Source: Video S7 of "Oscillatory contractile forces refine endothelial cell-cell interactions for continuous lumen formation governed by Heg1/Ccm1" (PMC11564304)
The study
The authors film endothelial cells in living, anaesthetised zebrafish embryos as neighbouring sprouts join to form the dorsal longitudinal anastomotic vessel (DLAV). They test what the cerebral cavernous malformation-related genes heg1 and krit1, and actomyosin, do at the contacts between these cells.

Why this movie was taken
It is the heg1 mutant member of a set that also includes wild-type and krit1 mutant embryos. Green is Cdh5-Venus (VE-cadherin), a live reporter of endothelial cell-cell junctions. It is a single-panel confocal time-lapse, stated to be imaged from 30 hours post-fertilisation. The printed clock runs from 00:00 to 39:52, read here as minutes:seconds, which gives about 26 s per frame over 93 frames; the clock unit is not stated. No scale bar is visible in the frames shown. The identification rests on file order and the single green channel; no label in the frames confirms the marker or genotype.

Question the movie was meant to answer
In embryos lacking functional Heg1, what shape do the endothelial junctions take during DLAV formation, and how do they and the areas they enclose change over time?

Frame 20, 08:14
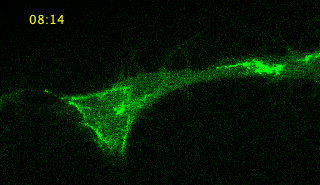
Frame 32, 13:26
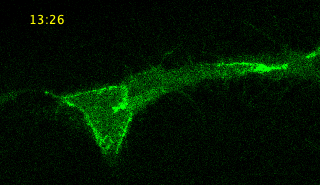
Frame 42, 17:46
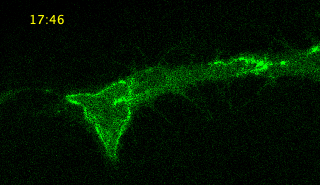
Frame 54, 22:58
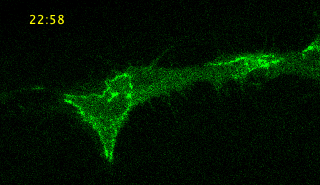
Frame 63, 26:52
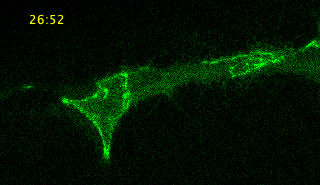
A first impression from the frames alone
Loss of the bridge to the neighbour coincides with slackening at two separate junctions. Seen: around frames 29-37 the thread to the neighbour is present, the triangle's dorsal side is straight and the elongated junction is at its thinnest and smoothest. As the thread fades (about 35-42), the dorsal side begins to sag (40-42) and the elongated junction becomes jagged, beaded and broader (37-45). The notes treat these as separate local events. Inference: the adhesive thread may have carried tension along the forming vessel, so its slip would let both junctions recoil and buckle. If so, some irregular shapes could follow from failed anastomosis rather than from a local junction defect.

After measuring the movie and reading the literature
Bridge dims, then the neighbouring edge sags
In one mutant zebrafish embryo, the adhesive link between two growing vessel sprouts dimmed abruptly and the junction edge beside it began to sag within about a minute, but whether one caused the other is untested, and a more distant junction did not shift as it would if the link had been holding it taut.

What is missing comes first. There is one event in one embryo, no cut, no force reporter, no fixed landmark and no chance-timing test, so cause is untested.

Neighbouring sprouts touch through thin protrusions, and VE-cadherin collects where they meet. In this heg1 mutant movie one such contact weakens. A bright patch approaches the triangular ring, a bright link joins it to the left apex from about frame 21, and at frame 35 the link falls from 58.6 to 24.6 in one step; the patch then retreats for the rest of the movie. A faint thread remains above noise, so full rupture is not shown.

The dorsal side of the ring is flat in frames 26-35 and sags from 36-37, reaching 7.5 px at frame 48; the fitted onset is 35.5, interval 34.5-36.25. The apex fork shifts right by about 2 px. Brightness and sharpness hold steady.

The elongated junction beads and broadens after a minimum at 33-35, but onset varies between 32.5 and 36.75 across most measures, and later in one, so it cannot be ordered. If tension along the vessel had been released, it should move right. It and three other regions move slightly left; only an edge-cut far-right patch moves right, noisily. The same measurement detects the apex shift, so the first reader's vessel-wide recoil is not supported.

Several results also weaken a local tether. The side had mostly straightened before the bright link formed. It straightened further while the link halved in frames 23-27. It sagged to 3.3 px and recovered in frames 11-17 without a bright link. And the vessel shifts dorsally from about frames 32-39: by hinge fit the bottom and the elongated junction move before the dimming, though threshold onsets spread around it. This could strain the link and alter the ring together, although translation or rotation alone cannot produce chord-relative sag.

My reading: local release at this one apex is slightly favoured (40%) over common movement (35%) and coincident local remodelling (17%).

None of three other movies opened shows a bridge failing, and contorted junctions occur there without one. The paper shows this movie at three times outside the bright-link period, plots pocket area only, and attributes shape to lost contractility. Junction detachment after heg1 or ccm1 knockdown is already reported. What is new is one timed association. Deciding it needs laser cuts of bridges in several wild-type and mutant embryos, with a fixed landmark.

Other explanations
1. Common dorsal movement of vessel or embryo (about 35%): it may strain the link and change the triangle together. For: bottom and elongated hinges, 32.25 and 32.5, have CIs ending before 35; the dorsal side's right end rises while the apex fork's height changes least. Against: pure translation or rotation cannot make chord-relative sag; threshold onsets straddle the dimming. No fixed landmark exists to separate embryo drift from vessel movement.
2. Independent local remodelling under low junctional contractility, the authors' account, with coincident timing (about 17%). For: similar shapes in krit1 S8 and heg1 S12 without bridge loss; opto-RhoA straightens krit1 junctions in the paper; sag varies without the link (frames 11-17). Against: tight timing.
3. Tension along the vessel carried by the bridge, slackening both junctions, as first proposed (about 5%). For: breadth minimum near the step; far-right patch moves right, though edge-cut and noisy. Against: elongated junction and three other regions move slightly left; elongated onset cannot be ordered.
4. Focus or projection artefact (about 3%). Against: steady intensity and sharpness; small z movement is not excluded.

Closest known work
PMC8380458 (opened by keyword) is nearest: rasip1 mutants lose junction tethering at the sprout base, the ring is 'released' and a stalk cell retracts; heg1 and ccm1 knockdown also show junction detachment during ISV formation. Same: contacts fail in the same pathway. Differs: sprout base, not a tip bridge in the DLAV. Left as new: only the frame-level timing of one bridge's dimming against sag of the adjoining junction. PMC11564304 (source, opened): contorted junctions explained by lost contractility. PMC6119192 (keyword): junction elongation by junction-based lamellipodia in the DLAV. PMC5680264 (keyword): VE-cadherin tension sensor in zebrafish; no bridge release in passages returned. PMC11550478 and PMC6557217: seen in searches, not opened.

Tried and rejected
Haze-normalised junction area was dropped because the reference box left the moving vessel. Automatic apex position jumped along the link at frames 31-33. Contour-versus-chord length as a test of passive slack failed: the traced path jumped at frame 34. A comoving ventral-lobe intensity gave no usable onset (CI 26-44.8). Ridge tracing fails after about frame 50. Pixel size is not stated, so results are in pixels. Not run: a chance-timing test, laser cutting, a force reporter, a fixed-landmark drift correction.

